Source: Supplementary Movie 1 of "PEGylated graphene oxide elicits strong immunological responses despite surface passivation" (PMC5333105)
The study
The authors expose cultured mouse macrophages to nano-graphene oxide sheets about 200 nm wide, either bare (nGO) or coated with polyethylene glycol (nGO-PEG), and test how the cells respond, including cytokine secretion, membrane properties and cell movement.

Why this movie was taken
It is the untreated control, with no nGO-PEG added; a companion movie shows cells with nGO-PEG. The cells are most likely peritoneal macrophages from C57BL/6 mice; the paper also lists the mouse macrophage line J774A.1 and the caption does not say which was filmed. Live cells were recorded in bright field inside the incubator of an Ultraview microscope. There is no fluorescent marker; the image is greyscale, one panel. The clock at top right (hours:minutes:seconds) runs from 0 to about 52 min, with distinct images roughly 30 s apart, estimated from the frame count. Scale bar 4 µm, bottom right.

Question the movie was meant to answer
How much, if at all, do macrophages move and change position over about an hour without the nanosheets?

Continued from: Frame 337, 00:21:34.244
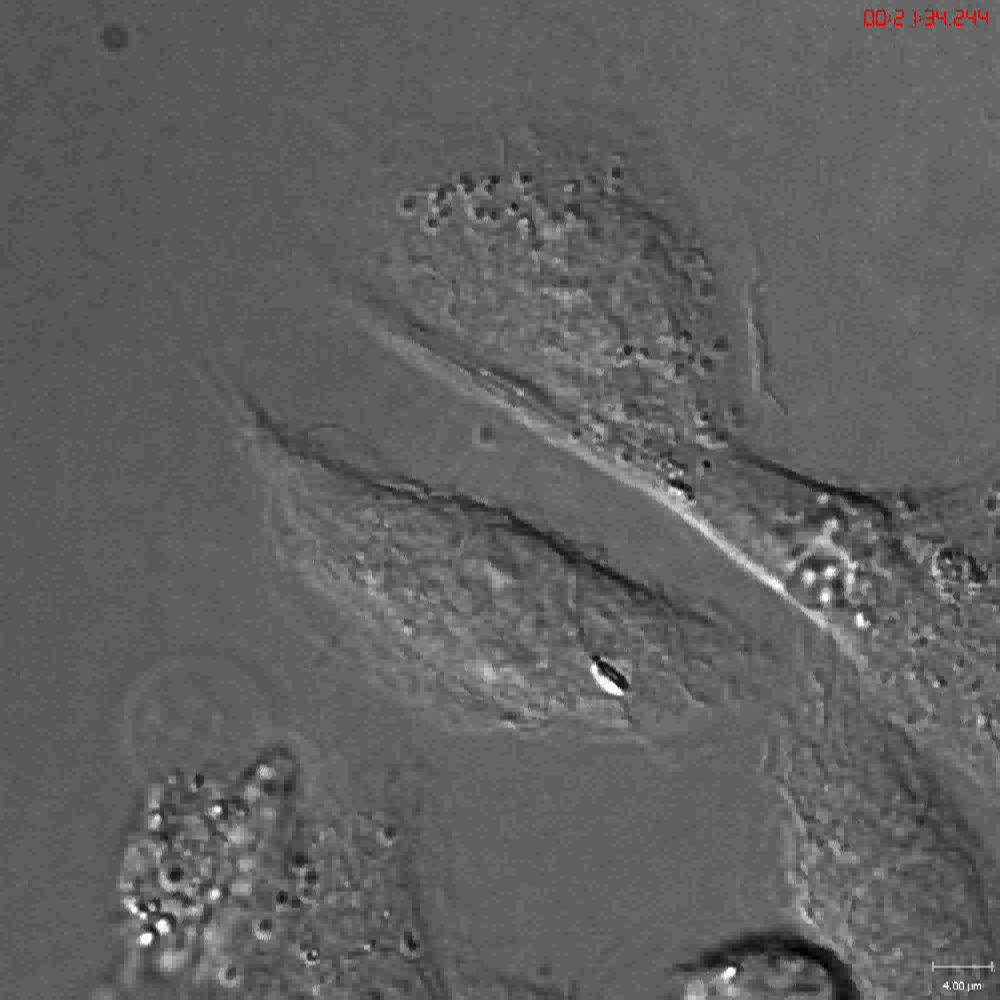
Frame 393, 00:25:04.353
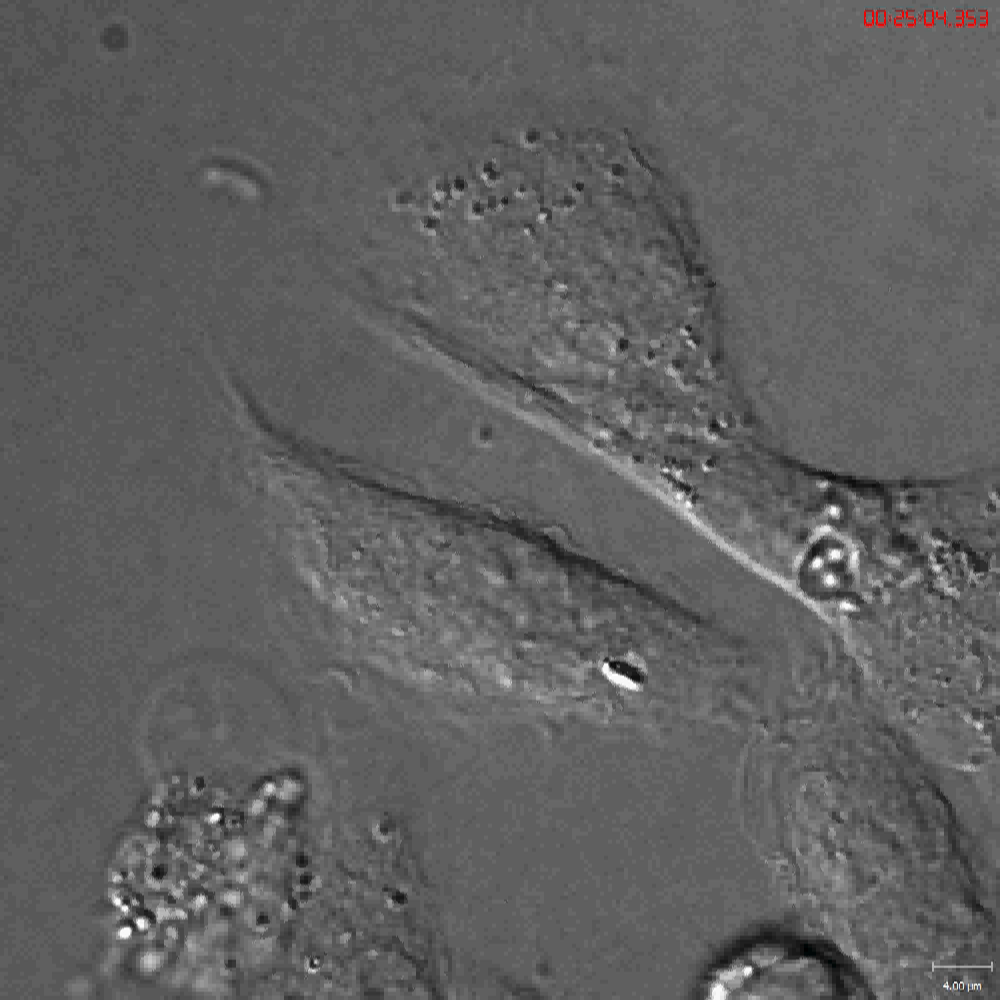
The untreated macrophages keep cycling protrusions, but here cytoplasm also follows one. The fan-shaped cell loses its outer-flank fold within about 30 s, then briefly raises folds on its far lamella. By the end its leading granules have scattered 2-3 µm outward while its flank tightens into a smooth concave arc. This suggests that spreading makes room for cytoplasm while tension pulls in the side, without clear whole-cell travel.

The central cell loses its small loop and its flank smooths. Its dense sliver tilts and shifts about 1 µm toward the lower cell, its largest step so far; cytoplasmic flow could do this without crawling. The lower cell spreads a thin, layered sheet about 3 µm toward it, while a rounded ruffle on their neighbour comes and goes within about a minute.

At the contact, the outline about 4 µm across sharpens around the bright granules. Having now lasted about ten minutes, it is more plausibly a lasting pocket or vacuole than the transient cup I suggested, though a membrane fold remains possible. The narrow body has also thickened there without reversing, from about 4-5 µm at the start to about 8 µm, probably as it broadens or overlaps its neighbour.

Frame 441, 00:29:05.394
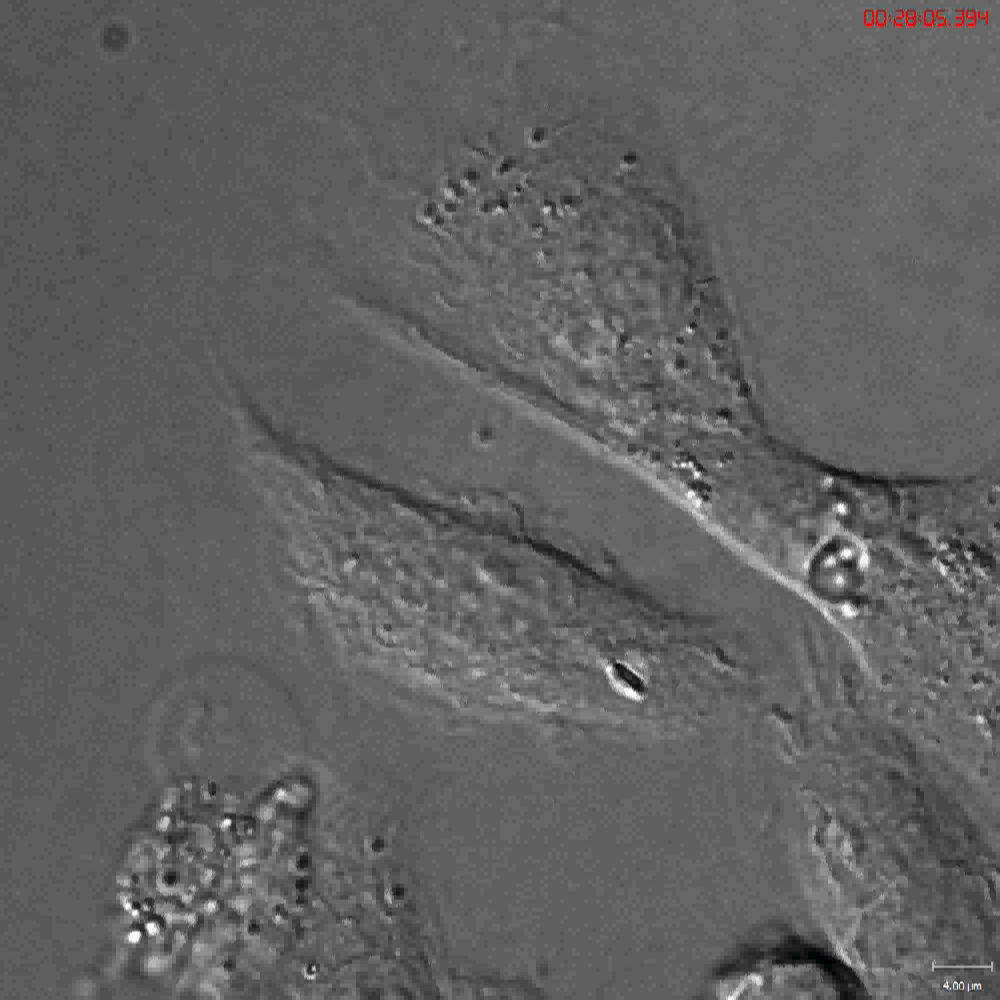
The untreated macrophages again redistribute cytoplasm, and the fan-shaped cell reverses its last change. A thin spiky ruffle stands about 3-4 µm beyond its concave flank near 26 min and folds away within about a minute. The flank and its granules then sit 1-2 µm farther out, while the leading granules regroup about 2 µm toward the body. The earlier tightening and forward granule scatter were therefore reversible, probably as protrusion and cortical tension trade places around the cell.

The lower cell withdraws its layered sheet within about a minute; by 28 min its facing margin lies 3-4 µm back, with fine spikes farther down. The central cell lifts loops on its upper flank and a small ruffle near its broad end, but its sliver stays within about 0.5 µm despite tilting.

At the contact, the curved border sharpens and straight strands appear beside it, consistent with tension. The ringed pocket persists throughout while its bright granules rearrange inside, strengthening the vacuole reading, though its origin remains unseen.

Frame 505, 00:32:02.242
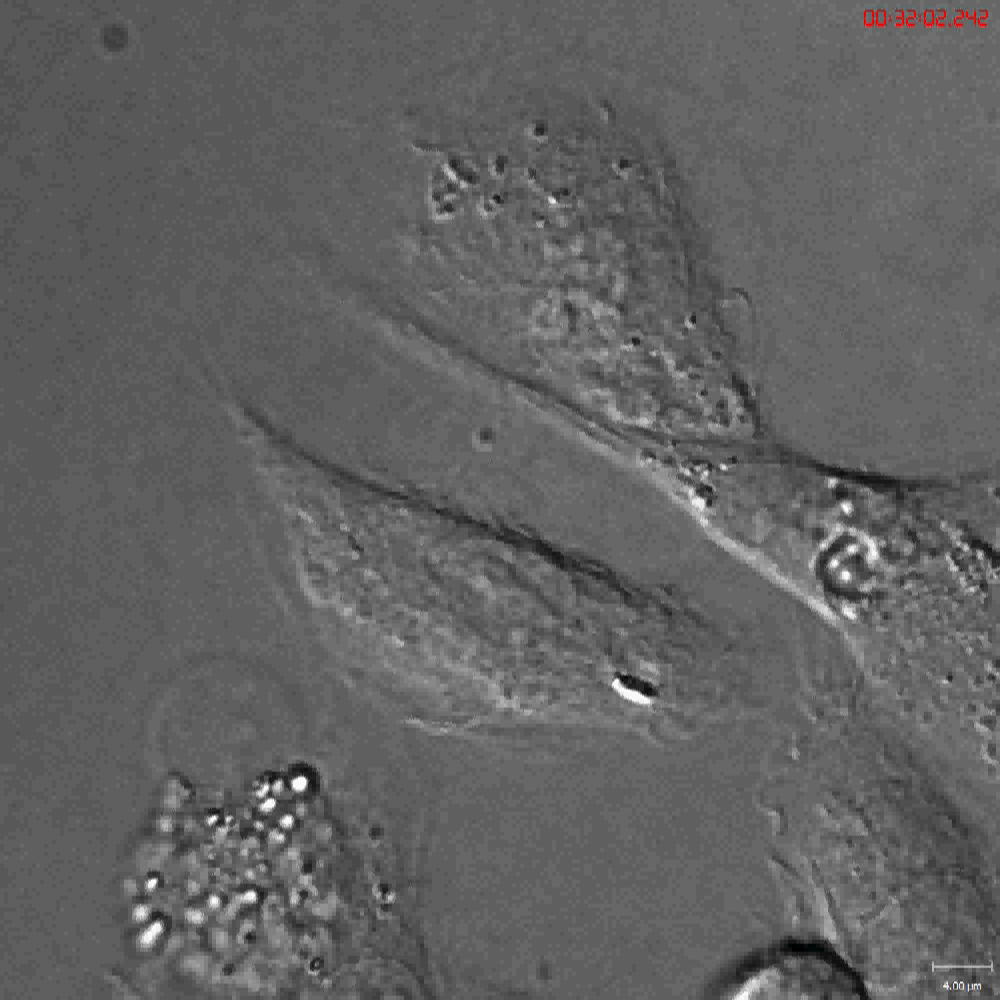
The untreated macrophages start new, shallow protrusions without gaining ground. The central cell's upper-flank loops settle, and in the last minute or so its lower flank raises a sheet whose folded edge runs about 10 µm. The thin lamella around its body also shows more clearly, but the dense sliver mainly rotates and shifts under 1 µm, so the body stays put.

The lower cell regains 2-3 µm of ruffled margin toward it, so its last withdrawal was also temporary. The vesicle-rich cell briefly lifts a curved ruffle from its thin flank. Its knob then resolves into bright vesicles within about 30 s while neighbouring cells look unchanged, so its thick part has probably tipped or settled again.

The fan-shaped cell's leading granules regroup, and a small loop stands off its concave flank. From midway, a taut line separates its base from the narrow body, favouring two overlapping cells over one joined cell, though a fold is possible. At the contact, a ruffle beside the pocket comes and goes within about a minute. The pocket persists, but its outline becomes coiled, so a membrane fold remains as plausible as a vacuole.

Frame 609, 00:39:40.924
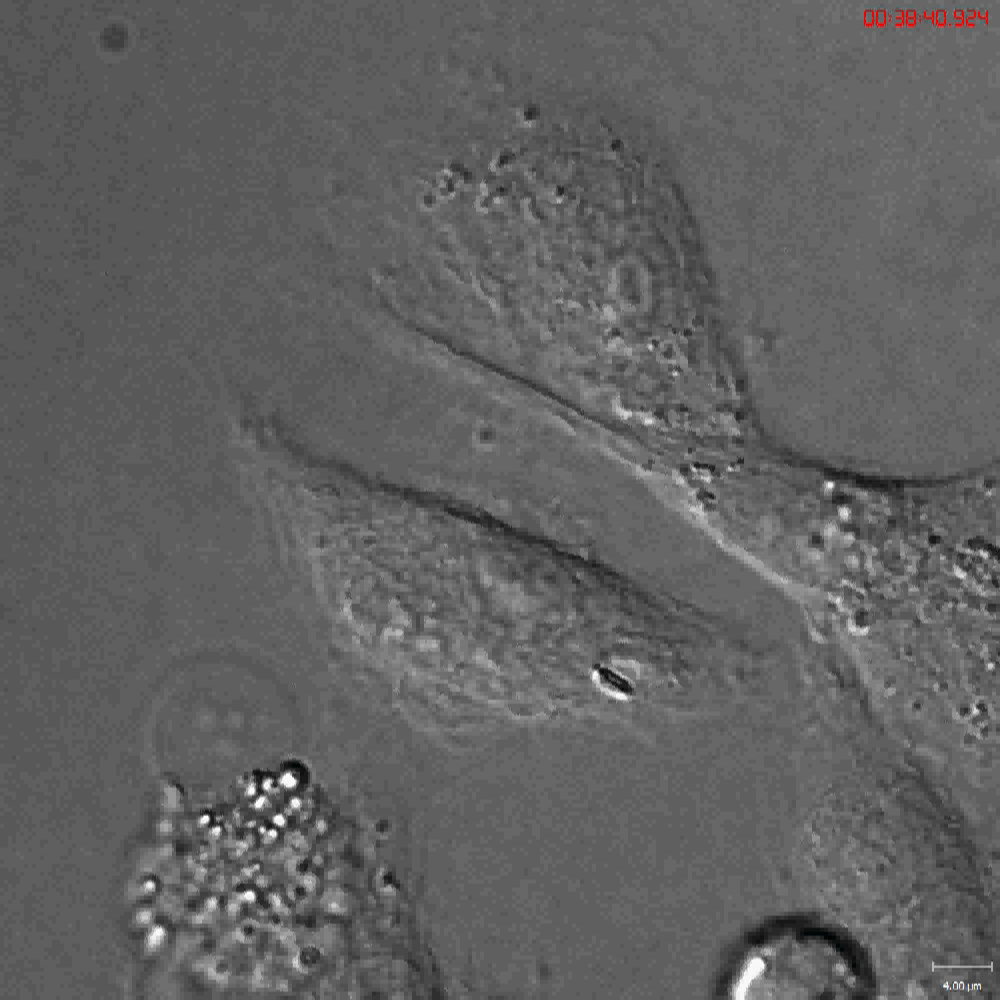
The pocket in the narrow body, which had lasted for many minutes, finally disappears, showing that even this long-lived structure was temporary. Its ring is open on one side by about 35 min and gone a minute later, leaving scattered vesicles. A membrane fold relaxing would explain this, as would a vacuole collapsing or fusing with the surface, and the frames cannot decide between them.

The central macrophage's lower flank pushes out a thin looped sheet roughly 9 µm long near 37 min, which by 38:40 folds back into ruffles against the body. The adjoining flank and tapered tip then draw in about 2 µm, probably as contraction overtakes protrusion. Its dense sliver moves about 1.5 µm back toward that tip, its largest step, opposing the earlier shift toward the lower cell and favouring internal flow over crawling.

The lower cell loses its ruffled margin again. The fan-shaped cell raises and resorbs outer-flank ruffles, while an oval outline, possibly a vacuole, appears in its body. Neither cell clearly travels.

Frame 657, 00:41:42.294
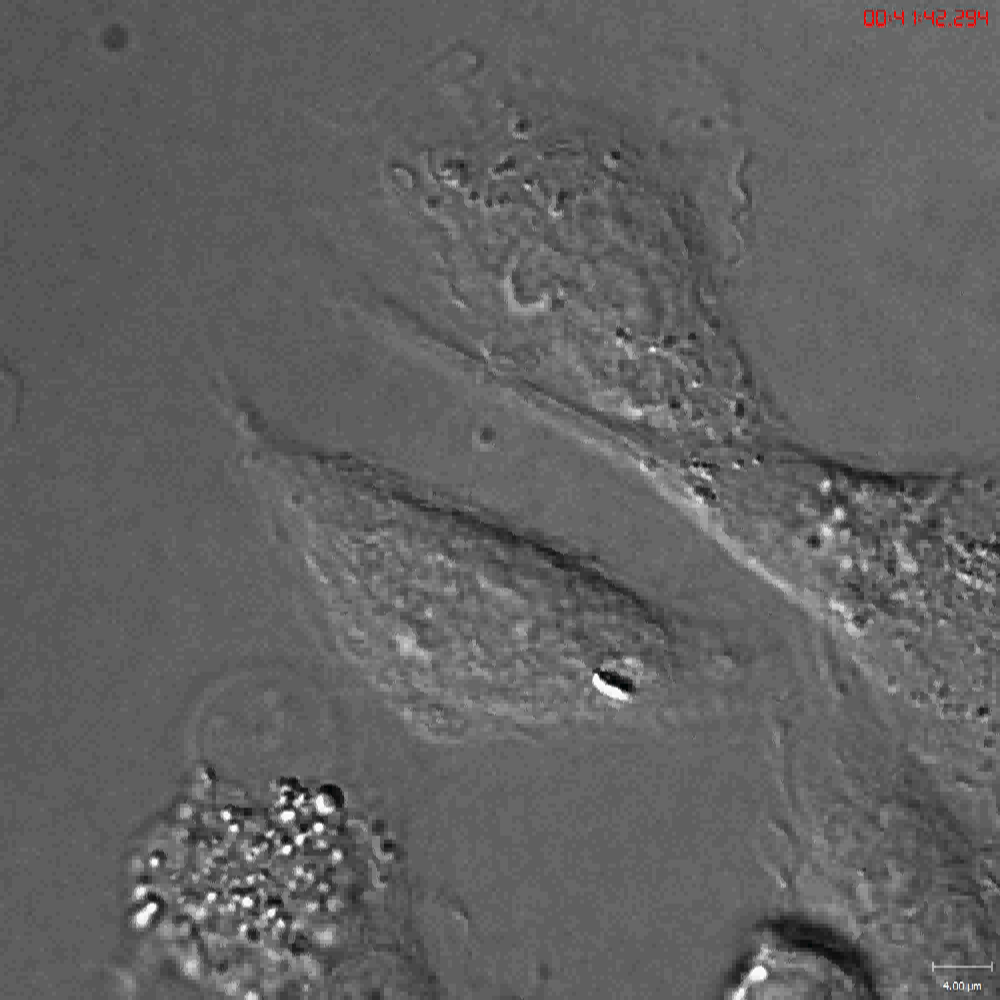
The untreated macrophages enter another burst of edge activity, and this time the vesicle-rich cell makes the largest shape change. Its knob sinks about 1 µm within 30 s, then leans steadily 2 µm or so toward its thin flank. A pale, defocused round outline beside it drifts by a similar amount, so that is probably part of this cell, perhaps a bleb above the focal plane. The opposite side stays put, which suits cortical tension tilting the thick part rather than crawling.

The fan-shaped cell raises far ruffles by 39:41. As these fade, a wavy sheet forms about 3 µm beyond its outer flank and still stands, while loops and a C-shaped fold appear late. Its oval outline is lost within about 30 s, favouring a fold over the vacuole I suggested.

The lower cell pushes a ruffled sheet 2-3 µm toward the central cell from about 40 min and keeps it for over a minute. The central cell's sliver tilts but hardly shifts, so again protrusion does not carry the body.

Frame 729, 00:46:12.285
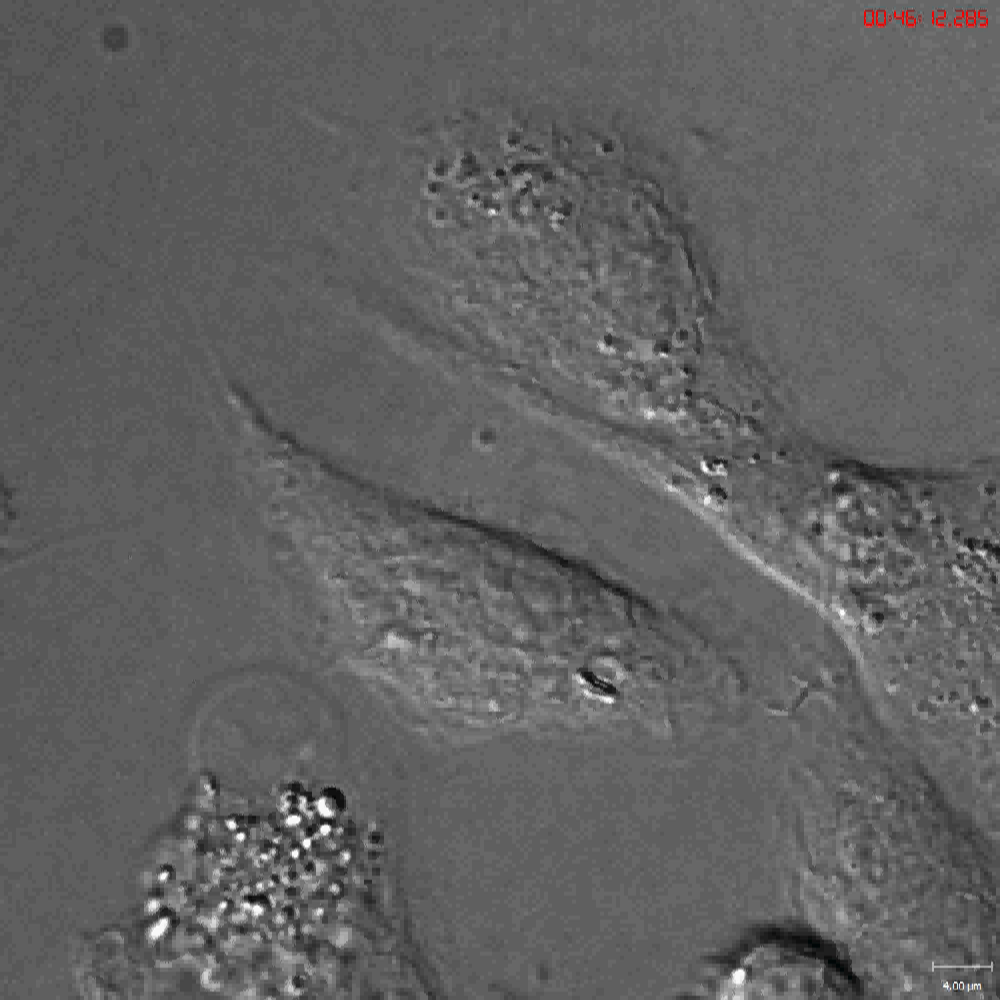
The untreated macrophages withdraw much of their last burst, and the fan-shaped cell sheds its protrusions without shifting its body. Its loops and C-shaped fold are gone within about a minute; two crescent ruffles on the side facing the narrow body last less than about a minute, and far folds on its free side rise and fade. By the end its outer flank is a smooth arc within about 1 µm of its earlier position, with thin lamella still beyond it near its base. Retrograde flow folding the ruffles back while the lamella stays attached would explain this.

The central cell lifts a small loop beside its tapered tip for under about 1.5 min, then its opposite end rounds out into the thin lamella, near a new forked ruffle by the lower cell's apex. The dense sliver drifts about 1 µm back toward the tapered tip, again favouring internal flow. A pale ring beside it could be a vacuole, or an optical halo.

The lower cell's ruffled sheet folds sharply, then withdraws. The vesicle-rich cell's knob stops leaning, as a small ruffled lobe spreads from its opposite base.

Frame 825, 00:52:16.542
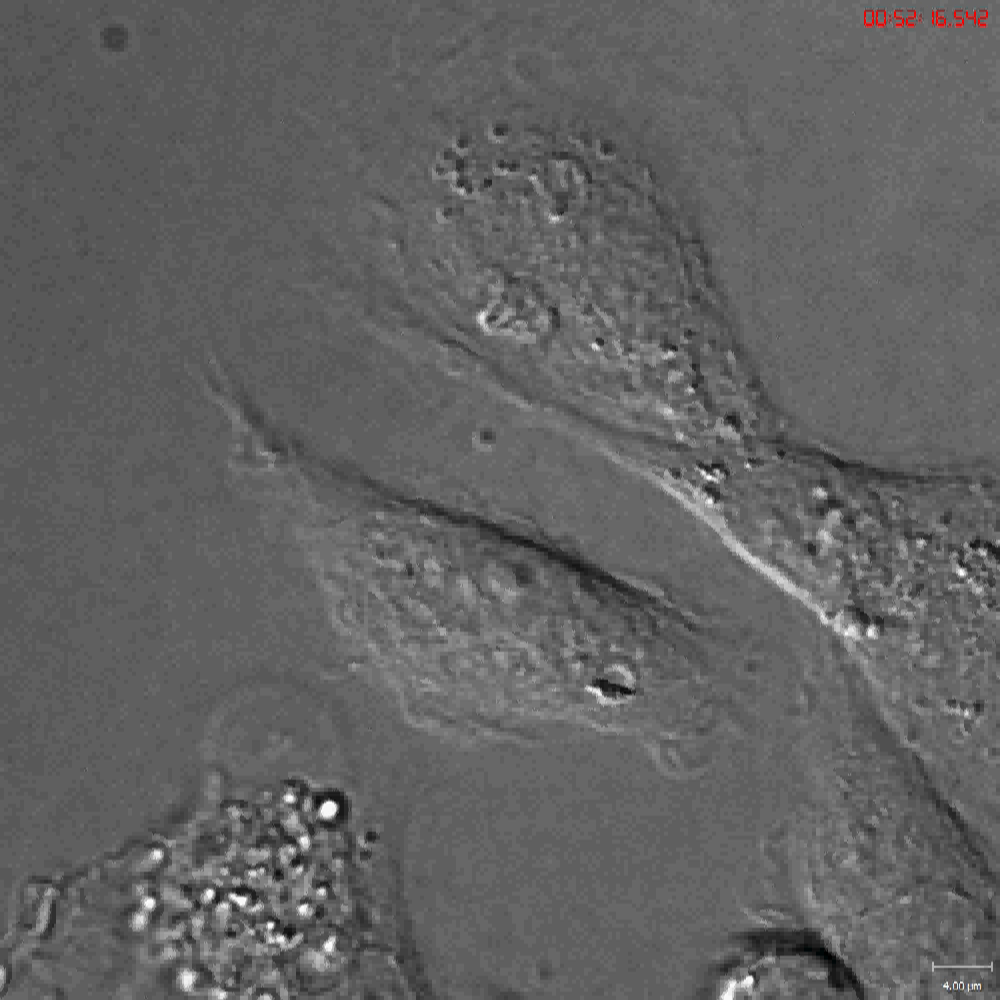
The untreated macrophages end the hour still remodelling, and the vesicle-rich cell makes the clearest new advance. From about 47 min, the small lobe at its base spreads into a ruffled sheet at least 5 µm farther out, to the field edge; from just before 50 min its margin also climbs along the flank. Its vesicles keep much the same place. Actin-driven spreading on new adhesions probably explains this, without committed crawling.

The central cell sheds a brief ruffle on its lower flank, then draws that flank and the region behind its tapered tip in by 3-4 µm, as a looped ruffle stands at its opposite end. Its dense sliver moves about 1 µm that way, undoing the last drift, and the pale ring moves with it, favouring an enclosing vacuole, though a halo would do the same.

The fan-shaped cell crumples a broad fold on the side facing the narrow body near 47:40, raises a ring-shaped fold at 49:14, loses it within about a minute, then curls and crumples another by the end. All resemble macropinocytic ruffles; uptake is unproven.

The control therefore shows restless edges, reversible cytoplasmic flow and little net travel in 52 min.

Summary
Untreated macrophages continually remodel their shape while staying close to where they began. Actin polymerisation probably drives the thin lamellae and ruffles, which retrograde flow and myosin contraction then pull back, while adhesions hold the bodies. From 0 to 13 min, the fan-shaped cell raises folds up to 8-10 µm beyond its granules and loses them, many within a minute. The central cell shifts cytoplasm away from its tapered end by 16 min and refills it by 19 min, with strands still gripping the dish. Protrusions then keep changing site. A pocket at the contact is outlined by about 15 min, lasts some 20 min and is gone by about 36 min. From about 47 min, the vesicle-rich cell spreads a sheet at least 5 µm outward. Between the first and last frames, its vesicle mass shifts about 4 µm toward the thin flank, mostly between 25 and 42 min, partly by tipping of its thick part. Slow change thus accumulates beneath the reversible edge activity.

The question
These macrophages move their edges vigorously but change position little. Between 0 and 52:16, the central cell's dense sliver shifts only about 2 µm and its tip stays in place, while the fan-shaped cell's leading granules move about 3-5 µm: roughly 0.05-0.1 µm/min. The frames at 12:55, 21:34 and 38:40 show the same cells in nearly the same arrangement, with different edges. The movie answers this clearly for this field but only partly for macrophages in general. It includes few cells, several cut off by the field edge, and internal landmarks can drift without crawling. Alone, it cannot show any nGO-PEG effect.

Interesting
1. The contact between the narrow body and its neighbour widens from about 4 to 9 µm, reaching 8 µm by 25 min, and a smooth concave arc replaces the dome. This could mean growing adhesion under tension, overlap or early fusion. I am confident of the widening, not of fusion; two-colour membrane and cytoplasmic dyes would test mixing, and myosin inhibition the tension.

2. Ring-shaped ruffles on the fan-shaped cell, as at 49:14, resemble macropinocytic cups. Unstimulated human macrophages ruffle and drink fluid constitutively (PMC4823870), so this could be a route for nanosheets. I am moderately sure they are ruffles, but unsure of uptake. Fluorescent dextran with an actin reporter, with and without calcium or latrunculin, would test this; EIPA is less decisive, because in that study the smaller vacuoles were less sensitive to it.

3. The dense sliver rotates and gains a pale ring, visible at 38:40 and 52:16. It could be a crystal in a phagosome, though a halo is possible; my confidence is low. LAMP1 labelling, polarised light and focal stacks would distinguish these.

